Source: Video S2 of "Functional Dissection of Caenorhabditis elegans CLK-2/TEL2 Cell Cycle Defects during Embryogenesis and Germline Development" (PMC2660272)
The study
The authors use temperature-sensitive and deletion mutants of clk-2, a conserved gene linked to DNA damage signalling, to ask what it does in embryos and in the germline. Embryos are followed by 4D microscopy and cell lineage analysis.

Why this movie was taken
It shows one embryo of the recessive temperature-sensitive mutant clk-2(mn159); companion movies show wild type and the other allele, qm37. Embryos were recorded at 25°C, the restrictive temperature. It is label-free DIC (Nomarski), greyscale, single panel, with no fluorescent marker. Stacks of 25 focal planes were taken every 35 s; the time between movie frames, the plane shown and the scale are not stated. The genotype is printed on the opening frame. Cell names (such as ABara, ABarp, ABalp, ABprp and MS) and an arrow are added by the authors; in the matching figure, arrows mark the inductive signal from MS and arrowheads mark the polarity of divisions.

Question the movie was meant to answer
How do the early cells of a clk-2(mn159) embryo divide, and where do their daughters lie relative to one another?

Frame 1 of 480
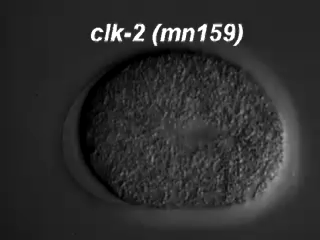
This is a one-cell *C. elegans* embryo, the zygote P0, inside its eggshell. Its cytoplasm is packed with yolk granules and other organelles, which give the coarse DIC texture; nuclei and spindles exclude them and appear as smooth areas. In wild type, PAR proteins polarise P0, and pulling forces on astral microtubules shift the spindle toward the posterior, so that P0 divides into a larger AB and a smaller P1. AB divides first, and the timing, axis and contacts of later divisions decide which cells receive signals, including the one from MS that induces certain AB descendants. CLK-2/TEL2 is known elsewhere to support PI3K-related checkpoint kinases. The movie asks whether this embryo, with CLK-2 compromised at 25°C, keeps that division pattern and places its daughters correctly.

P0 is still undivided, with no furrow crossing it. A smooth zone, elongated along the long axis and lying slightly off centre, has no crisp nuclear outline, so P0 has probably broken down its nuclear envelopes and is assembling or already using a mitotic spindle. A nucleus lying partly out of focus could look similar. The offset may reflect posterior displacement, but only the size and timing of the daughters will establish which end is posterior.

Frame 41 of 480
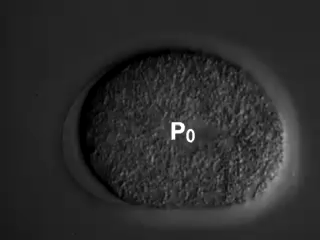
P0 has not visibly advanced: it remains a single undivided cell, with the same smooth zone along its long axis and no cleavage furrow. The authors' label now confirms that this is the zygote. Even individual yolk granules keep their positions, although in a living zygote they would be jostled continually by cytoplasmic flow and by microtubule-based forces. The movie is therefore almost certainly holding one time point for the titles, and these 40 frames should not be read as a mitotic arrest or a slowed cell cycle.

That caution matters here, because delayed early divisions would be a plausible effect of losing CLK-2, and this interval neither supports nor weakens that idea. Whether P0 is in mitosis, and which end is posterior, also remain open until a furrow shows where it divides.

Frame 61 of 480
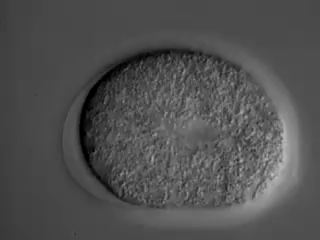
P0 shows no progress towards division: there is still no cleavage furrow, and individual yolk granules keep the same arrangement as before. The overall brightening is only the title fading, so this is still essentially one held time point and says nothing about how fast the mutant's cell cycle runs.

With the label gone, P0's granule-free region can be seen whole: a compact oval near mid-cell, slightly nearer one end, with no sharp round nuclear outline and fainter smooth extensions towards both ends. That fits a spindle lying along the long axis, with microtubule-rich asters excluding yolk at its poles, and so modestly favours mitosis over interphase. A nucleus or joined pronuclei out of focus remain possible. If it is a spindle, clk-2(mn159) has not prevented its alignment with the long axis, but the fate of each end still awaits the daughters' sizes.

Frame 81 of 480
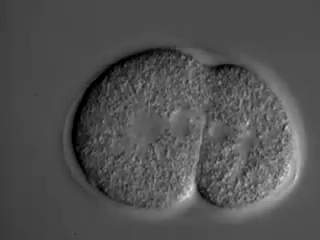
P0 is finishing its first, unequal division: the spindle elongated along the long axis, a furrow cut in behind mid-cell, and a new membrane is separating a larger AB from a smaller P1. The membrane is distinct on the side that furrowed first, while the late side has only a shallow notch, so the last part of the separation is still to come. The smooth oval was a mitotic spindle, and the end it lay toward is posterior.

During elongation, the anterior aster stayed rounded while the posterior one spread into a band across the axis. In wild type, that shape accompanies stronger cortical pulling on the posterior aster, so the PAR-dependent force imbalance is probably working here. The furrow swept most of the way across from one side before the opposite side indented; one-sided ingression also occurs in wild-type zygotes.

Small smooth nuclei are now re-forming on either side of the new membrane, with the asters still beyond them. Chromatin therefore separated without an obvious bridge in this plane, and clk-2(mn159) has not blocked division or its asymmetry.

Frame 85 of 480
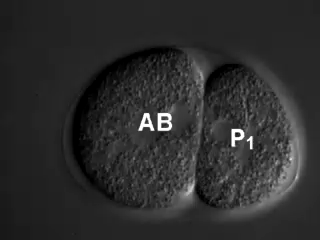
AB and P1 have sealed off from each other and are leaving mitosis. The boundary now runs from side to side, and the shallow notch on the late-furrowing side has deepened into a cleft with rounded cell shoulders. Actomyosin contraction probably drove this last ingression, with cortical tension then rounding the cells against each other.

P1's nucleus has become larger and rounder, and AB's is a broader smooth area, as expected when reformed envelopes import protein and chromatin decondenses. The labels cover much of the granule-free asters beyond the nuclei, but the narrow band in P1 is still partly visible on either side of its name, so the mitotic microtubule arrays have probably not yet been dismantled.

The authors' names confirm the AB/P1 assignment. Both cells appear to be entering interphase, so whether clk-2(mn159) alters their cycle timing is still open.

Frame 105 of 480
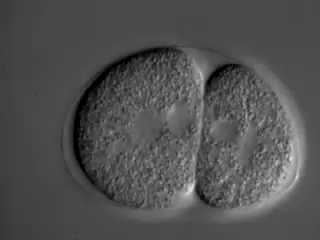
AB and P1 have not visibly advanced: their boundary and individual yolk granules keep the same arrangement while the labels fade, so this is again a held time point and tells us nothing about cycle timing in the mutant.

With the names gone, each cell shows a reformed nucleus next to the shared boundary and a separate granule-free zone farther from it. AB's zone is broad and rounded, while P1's is a narrow band lying across the long axis. These are probably the remnants of the spindle-pole asters. The P1 band keeps the flattened shape seen in anaphase, as expected if cortical pulling had stretched the posterior centrosome and its aster sideways.

AB's nucleus also looks larger than P1's, which could reflect its larger cytoplasmic supply or faster regrowth, although one focal plane cannot measure nuclear volume. Neither cell shows a new spindle yet.

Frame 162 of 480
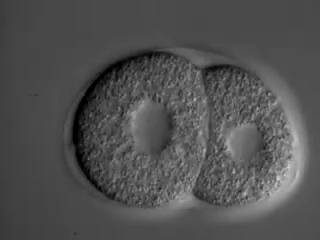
AB and P1 have passed through interphase and are probably now in prophase, preparing to divide. The old aster remnants dispersed first, and both nuclei moved away from the shared boundary and swelled as they imported protein, with DNA replication probably under way. AB's nucleus settled near its cell centre, while P1's moved posteriorly and then drifted slightly back. Microtubules from the duplicated centrosomes probably did this positioning.

AB's larger nucleus is now stretched across the embryo's long axis, as expected if its centrosomes lie at those two ends for a transverse spindle. P1's nucleus has lost its even, round outline and has a small smooth extension on its AB-facing side, possibly a centrosome; in wild type, P1's centrosome pair rotates onto the long axis.

AB has begun to bulge into P1. Neither cell shows a spindle, so the wild-type order of AB dividing before P1, a lag that partly depends on ATL-1/CHK-1 checkpoint signalling, remains untested here.

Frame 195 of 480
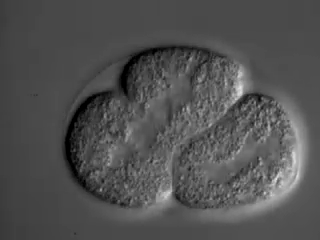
AB is in cytokinesis while P1 is still in mitosis, so clk-2(mn159) has not abolished the wild-type order of AB dividing first. AB's nucleus lost its crisp edge and shrank into a faint spindle region while P1's remained distinct; P1's envelope apparently broke down only after AB's spindle had begun to elongate, about two to three recorded time points after AB's. The authors' wild-type embryo shows a similar lag, so this sampling gives no sign of an abnormal delay in P1.

AB's spindle started transverse but tilted as it elongated, probably because the eggshell is too narrow for it. One end of AB now slides posteriorly over P1, making it the presumptive ABp and that side dorsal; the other end should become ABa. AB's furrow, first visible only on the anterior-dorsal side, is now deep there, with no matching indentation facing P1 in this plane, so separation is incomplete.

P1 has lengthened obliquely around a dumbbell-shaped spindle, probably in anaphase. That orientation supports centrosome rotation having worked, and should place EMS ventrally and P2 posteriorly.

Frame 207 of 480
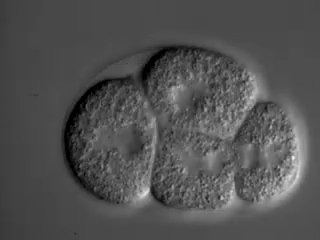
The embryo has reached the four-cell stage with a wild-type-like rhomboid layout, so clk-2(mn159) has not disrupted either division's axis or the resulting contacts. AB sealed first: a membrane separated ABa from ABp while P1's spindle was still elongating. P1's furrow followed, and a boundary now divides a larger ventral EMS from a smaller posterior P2, as expected if P1 inherited working PAR polarity.

ABp continued sliding posteriorly as P1 divided, and now lies over EMS and abuts P2, while ABa touches EMS but not P2. In wild type, P2 uses these contacts to signal through Notch to ABp and through Wnt to EMS; DIC shows that the contacts exist, not that the signals pass.

ABa and ABp have larger re-formed nuclei, whereas those of EMS and P2 are small and still beside their new membrane, preserving AB's lead. No chromatin bridge is visible in this plane.

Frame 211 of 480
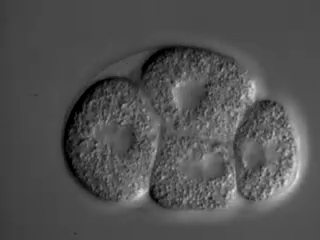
EMS and P2 have finished leaving mitosis and entered interphase, so all four cells now have re-formed nuclei. In the previous frame the two sisters had only narrow, band-like nuclei beside their new membrane. Both have since swollen and rounded, as expected when rebuilt envelopes import protein and chromatin decondenses. Each nucleus still lies on the side facing its sister, with a paler granule-free zone beyond it that is probably the remnant of the spindle-pole aster. P2 has become a smoother oval with a continuous edge against EMS, consistent with completed separation and recovering cortical tension.

ABp's nucleus has also enlarged and is wedge-shaped, perhaps because centrosomes or microtubules pull on its envelope, while ABa's remains rounder. The ABp–EMS boundary has blurred, more likely because it tilts through the focal plane than because the cells fused.

The contacts are unchanged, and no cell has a new spindle, so this mutant's next division timing remains untested.

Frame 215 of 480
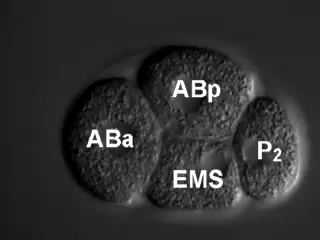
The four cells remain in interphase and are settling against one another, with no new spindle visible. ABp and EMS now meet along a sharp, nearly straight membrane, which confirms that they are separate cells and that the earlier blur was optical. ABa bulges into the junction where it meets both of them, and EMS's rounded ventral corner beside ABa has flattened, making the cells fit more closely. Cortical tension falling after mitosis, together with adhesion through cadherin and related proteins, probably lets these contacts spread.

EMS's nucleus stays towards P2, and the part of its cytoplasm not covered by the label shows less of the granule-free zone, as expected if the old spindle-pole aster is shrinking as yolk moves back in. The labels hide much of the other nuclei.

The authors' names confirm the assignments. ABp still touches P2 while ABa does not, so clk-2(mn159) has kept the contact asymmetry that normally distinguishes these AB sisters through P2's Notch signal; the signal itself cannot be seen here.

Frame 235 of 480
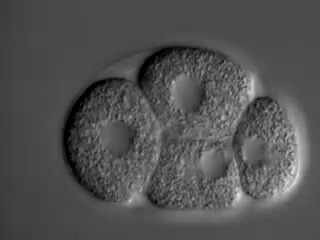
The four cells have not visibly advanced: their outlines, contacts and individual yolk granules are unchanged as the labels fade, so this is another held time point. It says nothing about interphase length in the mutant.

With the names gone, all four nuclei show distinct edges and no spindle is visible, which supports interphase throughout. ABa and ABp have larger nuclei lying well inside their cells, while those of EMS and P2 are smaller and still near their shared boundary. That fits the AB daughters' head start in nuclear import and centring, although their larger cytoplasmic supply could also contribute, and one plane cannot measure volume.

EMS and P2 each keep a small, pale granule-poor patch on the side of the nucleus away from the sister, probably a remnant of the spindle-pole aster around the centrosomes. Whether EMS and P2 will orient their next spindles normally remains open.

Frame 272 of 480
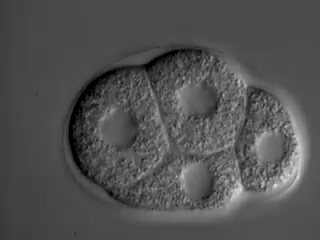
The four cells have progressed through interphase, and ABa and ABp are probably now entering mitosis ahead of EMS and P2. All four nuclei swelled, as expected from continued protein import and probable DNA replication. ABp's nucleus then lost its smooth outline and broadened along the embryo's long axis, and ABa's edge roughened too, which suggests late prophase or envelope breakdown beginning. The nuclei of EMS and P2 stay crisper, so clk-2(mn159) has kept the AB lineage's lead, though the size of the lag cannot be judged.

The sister nuclei of EMS and P2 moved apart: P2's shifted posteriorly early on and then held, while EMS's travelled steadily in an anterior-ventral direction, probably drawn by centrosomal microtubules.

The cells also packed more tightly. ABa and ABp joined along a longer, straight boundary, and EMS extended forward beneath ABa, probably through adhesion and lowered cortical tension. ABp still touches P2 and ABa does not. No spindle is visible, so EMS's division axis remains open.

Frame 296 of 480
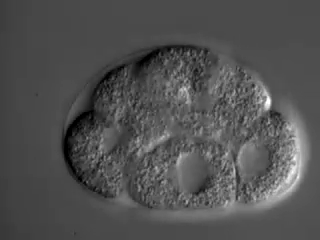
ABa and ABp have gone through mitosis nearly together and are now in cytokinesis, while EMS and P2 still keep intact nuclei. Both AB nuclei shrank to small smooth patches, confirming envelope breakdown, and stayed compact and rounded instead of lengthening in this plane. Their spindles were therefore probably seen end-on, along the left–right axis as in wild type. The cells then rounded and parted into shifted lobes: one ABa daughter lies anterior-ventral and another probably anterior-dorsal, while ABp has put out a posterior-dorsal lobe over P2. The dorsal lobe between them cannot be assigned, because left–right sisters overlap in depth. In wild type, such skewing of left–right divisions establishes embryonic handedness, but one plane cannot show which lobe is left. Separation within the cell mass is unresolved.

EMS withdrew its forward extension beneath ABa and rounded up, perhaps through rising premitotic tension and pressure from the dividing neighbours. P2's nucleus moved toward EMS, probably drawn by its centrosomes; wild-type P2 does this as its polarity reverses. Neither cell shows a spindle yet.

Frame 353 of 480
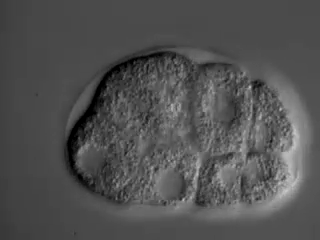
EMS and then P2 have divided, taking the embryo to the stage with four AB granddaughters plus MS, E, C and P3. EMS lost its nuclear outline while P2 kept an intact nucleus, and P2's furrow followed EMS's by about six recorded time points, the same lag as in the authors' wild-type embryo, so clk-2(mn159) preserves this order and spacing here. EMS's spindle elongated along the embryo's long axis, giving an anterior MS and a posterior E beside P2. In wild type, partially redundant Wnt and MES-1/SRC-1 signalling from P2 orients this spindle and helps specify E as gut (PMC11030239); the axis fits working signals but does not prove gut fate.

P2's spindle began oblique and swung toward dorsoventral as it elongated, before a posterior furrow cut in. P2 split into dorsal C and ventral P3, whose nucleus lies close to E, consistent with the wild-type polarity reversal.

The anterior-dorsal and dorsal lobes of the AB mass now form one outline, and only two AB nuclei lie clearly in focus, so the other AB granddaughters' nuclei are probably out of this plane. MS lies beneath AB cells, but induction remains untested.

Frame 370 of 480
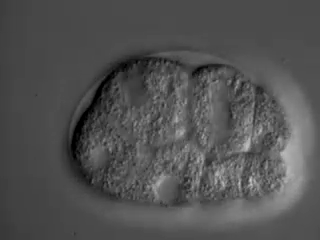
The AB granddaughters are entering their next mitosis ahead of MS, so clk-2(mn159) still keeps the AB lineage's lead. In the posterior-dorsal AB cell, an ABp daughter, the nucleus first swelled to a large, sharp-edged oval; its outline then dissolved quickly and the clear region narrowed into a long dorsoventral band. That fits envelope breakdown and a spindle now lying across the embryo's long axis, probably near metaphase or early anaphase, although no furrow is visible. The anterior-dorsal AB nucleus also enlarged and then shrank to a blurred patch, so it is probably in mitosis too. The anterior-ventral AB cell's state is unclear.

MS keeps a crisp round nucleus close to its ventral surface, and its curved border with the overlying AB cell has become distinct. In wild type, MS signals to particular AB descendants after this AB division, so the spindle axes now help decide who touches it.

The nuclei of E, P3 and C disappeared together soon after division, which more likely reflects a focal shift than renewed mitosis.

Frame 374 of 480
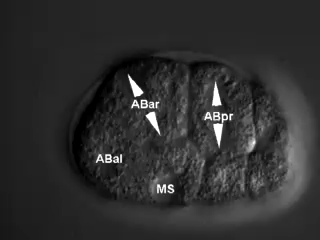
ABar and ABpr are now dividing, with both spindles running mainly dorsoventrally. ABpr has filled out its dorsal corner against ABar, and their shared membrane is now sharp and straight. ABpr's clear band still runs through the cell without a furrow, so it is probably in metaphase or anaphase; ABar's spindle is largely hidden by its label, and cytokinesis has not visibly begun in either cell.

The authors' arrowheads mark ABpr's axis as nearly vertical, supporting my earlier reading of its clear band as a spindle, and ABar's as tilted, with one pole anterior-dorsal and the other directed toward MS. In wild type, Wnt signalling turns ABar's spindle roughly perpendicular to those of its AB cousins (PMC11030239). Here the two marked axes differ by only about 25°, against about 70° in the authors' wild-type embryo, which points to a defect in that orientation, although tilt in depth is hidden in one plane.

MS keeps a smooth, undivided nuclear region. ABar's ventral daughter should end up near it, but contact and induction remain to be seen.

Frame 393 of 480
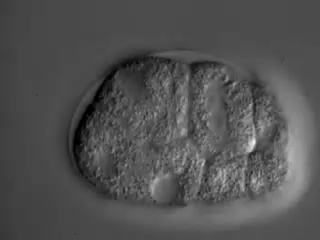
The AB granddaughters have not visibly advanced: membranes and individual yolk granules hold their arrangement as the labels fade, so this is another held time point and says nothing about mitotic timing in the mutant.

With the names gone, ABpr's spindle region shows whole, as one continuous granule-free band running dorsoventrally with no furrow across it. That fits metaphase or anaphase. ABar instead shows a broad clear zone at its anterior-dorsal end and a fainter one near MS, with yolk between them. These are probably the two spindle-pole asters, with the middle of the spindle out of this plane. Their line is tilted from ABpr's but still roughly dorsoventral, so a defect in ABar's Wnt-dependent orientation remains possible.

ABal has a small, soft-edged clear patch that could be a spindle seen end-on or an out-of-focus nucleus. MS has a large, sharp-edged nucleus, so it is still in interphase or at most early prophase, behind ABpr and ABar.

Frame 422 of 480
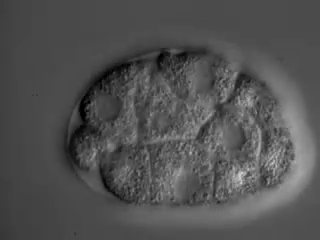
ABpr and ABar have completed mitosis, and their daughters are packing together as interphase nuclei re-form. ABpr's spindle lengthened into a long band tilted posterior-ventrally, the cell bent around C, and a furrow rapidly split it into a dorsal daughter and a rounded one wedged between MS, E and C. That lower cell, probably ABprp, soon showed a distinct nucleus.

A membrane now separates ABar's anterior-dorsal daughter, with a crisp round nucleus, from the more posterior cell directly over MS, whose nucleus is fainter. This fits the tilted axis seen earlier. In wild type, ABara normally receives MS's Notch signal; if this posterior cell is ABarp, the wrong sister may be exposed. Contact alone cannot show induction, and the identities need confirming.

Two lobes parted anteriorly by a cleft are probably ABal's daughters, and the ventral one touches MS. MS remains undivided; its nuclear edge has softened, either from focus or from approaching prophase.

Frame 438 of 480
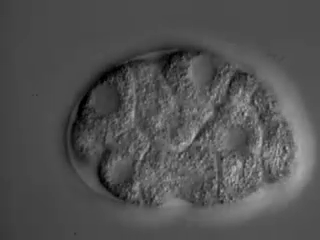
MS has now gone through mitosis and is in cytokinesis, while the AB daughters beside it remain in interphase. Its softened nucleus lost its outline, so the earlier softening was probably prophase, and a ventral furrow then appeared midway along the cell and deepened. A furrow there implies a spindle lying roughly anterior–posterior, as expected for making MSa and MSp. The smooth patch in the posterior half is probably a spindle pole or re-forming nucleus. No membrane crosses MS yet.

The overlying AB cell, possibly ABarp, kept touching MS until this division, and its once-flat lower border now bulges into MS, probably filling space as MS constricts. The presumptive ABalp also stayed against MS and now shows a distinct nucleus. Both cells were therefore positioned to receive MS's signal, but reception cannot be seen.

The anterior AB cells closed the cleft and small gap between them, probably through spreading adhesion as their nuclei grew.

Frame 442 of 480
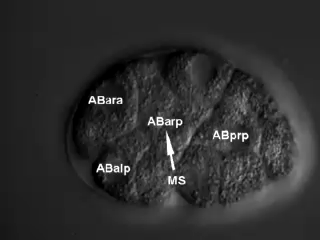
MS is continuing cytokinesis: its ventral furrow has narrowed and deepened into a steep cleft, as expected from a contracting actomyosin ring, though no complete membrane between its daughters is visible. ABarp's rounded lower end has tapered into a wedge pointing toward that furrow, and its border with ABprp has straightened and extended ventrally, probably as the neighbours fill space left by the constricting MS.

The authors' names confirm that the cell over MS is ABarp, while ABara lies anterior-dorsal and does not touch MS in this plane. In wild type, MS signals through Notch to ABara and ABalp, inducing pharyngeal fates. Here the tilted ABar division has apparently placed the wrong sister against MS, while ABalp keeps its contact. The arrow marks the authors' inferred MS-to-ABarp induction; DIC shows neither ligand nor response. Altered ABar spindle orientation therefore offers a route from reduced CLK-2 function to misdirected signalling, but the molecular link remains unknown.

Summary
In early *C. elegans* embryos, PAR polarity, spindle forces and cell contacts turn division axes into signalling geometry. Times are given as frames because the movie interval is unstated; each recorded time point fills about four frames, and title holds stop the movie (1–64, 85–108, 215–238, 374–396, and 442 to the end).

P0 was cutting into a larger AB and smaller P1 at frame 81, and the two cells had sealed off by frame 85. AB then divided before P1 (frame 195), producing the rhomboid four-cell layout by frame 207, with ABp but not ABa touching P2. ABa and ABp divided next (frame 296). EMS, then P2, had divided by frame 353, giving MS, E, C and P3. ABpr and ABar were in mitosis by frame 370, on tilted but roughly dorsoventral axes, and had completed it by frame 422. ABar's division left ABarp over MS and ABara anterior-dorsal. MS was in cytokinesis by frame 438. Reduced CLK-2 function therefore left the early division programme largely recognisable, before ABar's daughters were placed abnormally.

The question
The movie answers this partly. Divisions through the four-cell stage looked close to the authors' wild-type embryo in axis, order and placement (frames 81, 195, 207–215), and EMS divided along the long axis (frame 353). The departure came at ABar: its marked axis lay about 25° from ABpr's (frames 374–393), against about 70° in the wild-type movie and nearly parallel in the qm37 movie. ABarp consequently lay against MS, while ABara, the normal recipient of MS's signal, did not touch it in this plane; ABalp kept its contact (frames 422–442). The authors' arrow marks ABarp as the induced cell here and in qm37, but ABara in wild type; DIC cannot show signalling. One embryo per genotype and one displayed plane leave penetrance and contacts in depth unresolved.

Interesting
1. EMS divided along a normal axis although ABar did not. EMS has partially redundant Wnt and MES-1/SRC-1 inputs, whereas ABar depends mainly on Wnt (PMC11030239), so a weakened Wnt response could show only in ABar. Loss of MOM-5/Frizzled or CED-10/Rac misorients ABar, and in *ced-10* mutants ABarp replaces ABara against MS (PMC2814829), the placement seen here. Confidence is moderate for the difference, low for its cause. Image tubulin in many clk-2 embryos, with and without *src-1* or *mes-1* depletion: EMS should fail if Wnt orientation is impaired.

2. The misplaced spindle is not explained by a visible change in neighbours. ABpr separates ABar from C in this plane (frame 370), but the wild-type movie shows the same arrangement before its ABar divides normally. C is thought to supply a cue to ABar, so a contact lost in depth remains possible, as does a failure to respond to an intact contact. Confidence is low. Reconstruct membranes in 3D from the 25-plane stacks, then restore or replace C–ABar contact using isolated blastomeres.

3. AB descendants kept their lead by a near-normal margin. AB's furrow preceded P1's by about four recorded time points in both mutant and wild type, and EMS's preceded P2's by about six in both; the AB cycles were not longer (about 20 then 23 time points, against 23 then 27), if both movies were sampled alike. CLK-2 protein is drastically reduced in mn159 (PMC12536316), so these cycles may need little of it, or residual protein suffices. Confidence is high for order, moderate for the absence of a large delay after AB's first cycle, and low for chromosome integrity, since no obvious bridge in one DIC plane proves little. Time many embryos from P0 onward, with histone-labelled chromosomes in mutant and CLK-2-depleted embryos.

